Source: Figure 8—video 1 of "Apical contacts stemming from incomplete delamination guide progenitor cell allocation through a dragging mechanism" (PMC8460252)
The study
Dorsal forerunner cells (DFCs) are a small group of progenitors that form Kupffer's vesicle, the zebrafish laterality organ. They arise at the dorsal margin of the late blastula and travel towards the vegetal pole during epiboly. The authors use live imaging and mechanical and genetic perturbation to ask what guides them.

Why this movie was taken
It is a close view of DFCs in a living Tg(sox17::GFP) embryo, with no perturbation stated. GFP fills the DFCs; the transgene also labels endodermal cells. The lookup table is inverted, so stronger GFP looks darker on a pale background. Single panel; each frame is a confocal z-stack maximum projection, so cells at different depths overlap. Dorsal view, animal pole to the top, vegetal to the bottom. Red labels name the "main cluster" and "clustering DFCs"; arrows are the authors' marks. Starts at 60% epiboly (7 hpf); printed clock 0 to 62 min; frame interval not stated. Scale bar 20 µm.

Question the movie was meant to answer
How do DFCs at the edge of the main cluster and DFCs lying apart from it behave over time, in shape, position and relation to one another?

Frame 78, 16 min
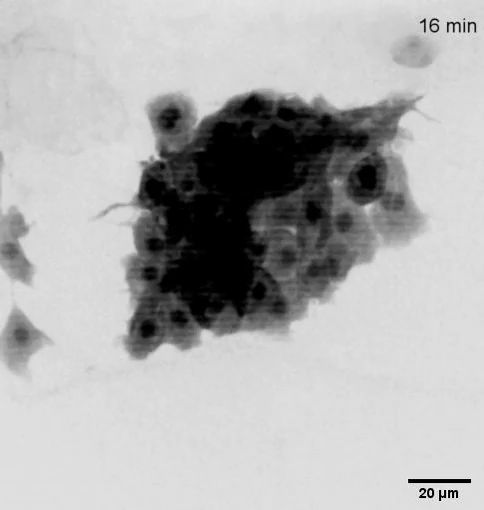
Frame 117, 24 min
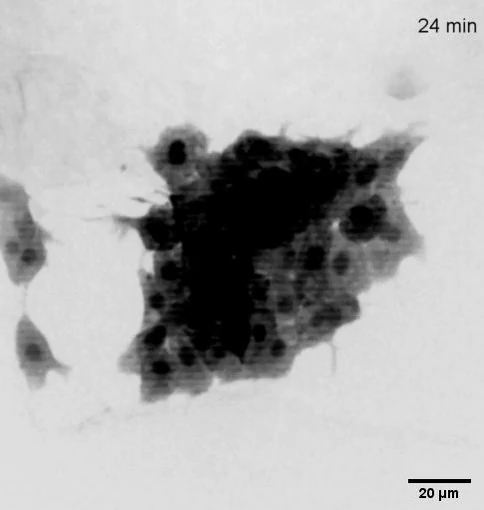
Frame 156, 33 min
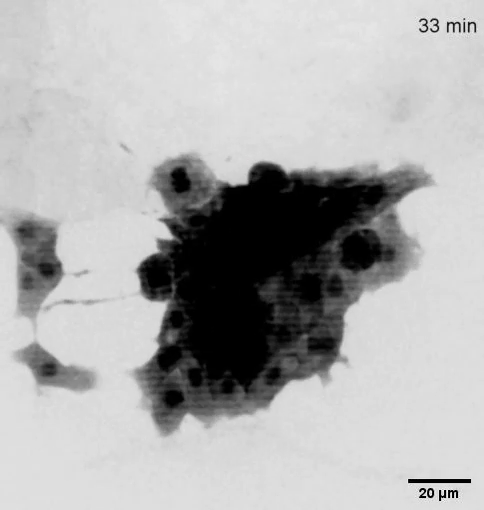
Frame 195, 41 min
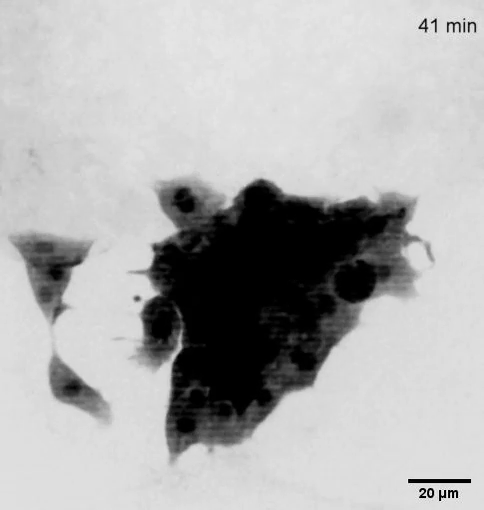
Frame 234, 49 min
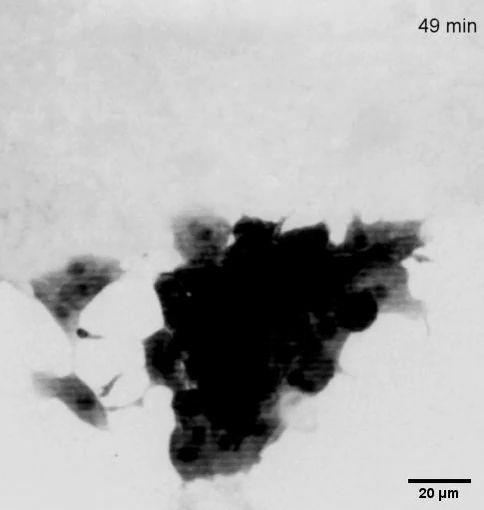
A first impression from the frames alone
One flank DFC makes most of the long bridges and slides vegetally past its neighbours. A single, apparently continuous cell sends the early filaments, the bridge at 33 min, the bridge to the lower lateral cell and the thick contact at 55-57 min. Neighbouring rim cells mostly make short points. This cell also gains roughly 20 µm on the vegetal corner nuclei and repeatedly opens and closes its contact with the cluster. Inference: it may be a temporary connector with weak cluster adhesion and high protrusive activity, or simply the nearest cell with free space. Whether DFC edges hold distinct behavioural types is not explained by the background.

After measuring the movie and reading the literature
One edge cell makes most long bridges
In one zebrafish embryo, a single bright cell on one side of the forerunner-cell cluster made 8 of the 12 longer threads counted on that side and moved about 20 micrometres closer to the cluster's leading corner in an hour, but one cell in one embryo cannot show whether it is a special kind of cell.

Dorsal forerunner cells gather into one cluster before building Kupffer's vesicle. Some start apart and must be brought in. The first reader noticed one rounded flank cell that seemed to do most of the reaching and to slide along the cluster. What cannot be answered comes first: this is one cell in one embryo, with no marker for adhesion or apical attachment, so neither a cell type nor a cause can be tested.

What is seen holds in part. It is one cell: its nucleus is tracked from frame 3 to 294 with no visible exchange. Of 12 attached left-flank processes longer than 8 um, 8 come from it, 3 from other cells and 1 is unresolved. By eye it is the end point of 5 of 6 spanning contacts; the last joins the rim above it. The 'thick contact' is a thin thread between tapered cells whose bodies stay at least 10.8 um apart.

It also moves. Its distance to the vegetal-corner nucleus falls from 46 to 26 um, mostly between frames 129 and 201. Its neighbours fall back as they go out of view, so the passing is mutual. A control cell on the other flank also gained about 8 um by frame 201, so shared shape change contributes. Much of the slide falls between contacts, which does not favour pulling by visible bridges.

Several measurements speak against a special cell. Neighbours made filaments too. For processes over 5 um, the pooled right flank has more (73 against 32 image-counts), and 122 detached pieces could not be assigned. The cell is brighter than its left-flank neighbours, which favours seeing its threads. Other measurements speak against the plain positional account: the corner was nearer to the separate cells at frames 84-117 and 153-183, and the rim above was nearer at 213-234 and 276-294. Distance alone is an incomplete rule.

The authors already report that edge cells send long, aligned, longer-lived protrusions that start clustering, from three embryos, pooled by class rather than by cell. Their second movie shows facing corner cells making contact. The other paper opened times protrusions facing mesoderm.

I conclude that an ordinary edge cell with a favourable position and loose contacts is the likeliest account: a per-cell detail of a published behaviour. Mosaic membrane labels in many embryos, counting bridges per edge cell against gap distance, would show whether a lasting connector role exists.

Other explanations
1. Distinct connector state (very protrusive, weak cluster adhesion). For: 8 of 12 events over an hour from one cell, clefts, not always nearest. Against: 3 of 12 from other cells, 1 unresolved; n = 1 cell; no marker. About 0.17.
2. Detection bias as sole cause. For: A's cytoplasm is brighter than N1, N2 and C1 (158-183 vs 121-155 grey levels below background), so its threads cross the display cut-off more easily; many threads look broken. Against: pale lateral and right-flank cells also show visible thin processes. R is nearly as bright but has little free edge, so it is a weak control. About 0.13.
3. Traction along bridges causes the slide. For: the slide (129-201) partly overlaps the 141-165 bridge. Against: that bridge ran sideways, and about 9.5 um of the slide came at 165-201, after it faded and before contact with the lower lateral cell at about 207-210. Undetected thin tethers cannot be excluded. About 0.07.
4. Several cells in turn: tracking argues against it. About 0.03.
5. Compaction alone (concerns the slide, so not added to the above): cluster area fell from about 5,500 to 4,240 um2, partly by leaving the image, and R also gained about 8 um by 201, so shared compaction contributes; it does not explain the fall-back of N1 and N2.

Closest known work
Nearest, opened: PMC8460252 (the source). Same: long edge protrusions joining separated DFCs. Left as new: in one embryo one tracked cell supplied 8 of 12 left-flank events and changed neighbours. Also opened: PMC4958335: DFC protrusions of three types with timed round trips; those face mesoderm and retract, and no per-cell bridging was found in the passages read. Abstracts only: PMC7062744, KV cells linked by cytokinetic bridges, a different origin because these threads are seen growing out; PMC6718686, protrusions restricted to a leader in fly border cells; PMC13344959, DFCs transcriptionally homogeneous, weakly against a stable subtype.

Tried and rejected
Cell swap (tracking). Nearest-cell-only rule (incomplete fit). Compaction-only slide (incomplete; R moved too). Splicing: only regular triplicate frames. First census assigned processes by distance to the nucleus and misplaced some of A's own, so events were relinked and checked by eye. The first R track failed from a bad seed and was redone; the repeat was lost after frame 216. Animal-edge track lost after 162. Searches found no per-cell study of DFC bridging.

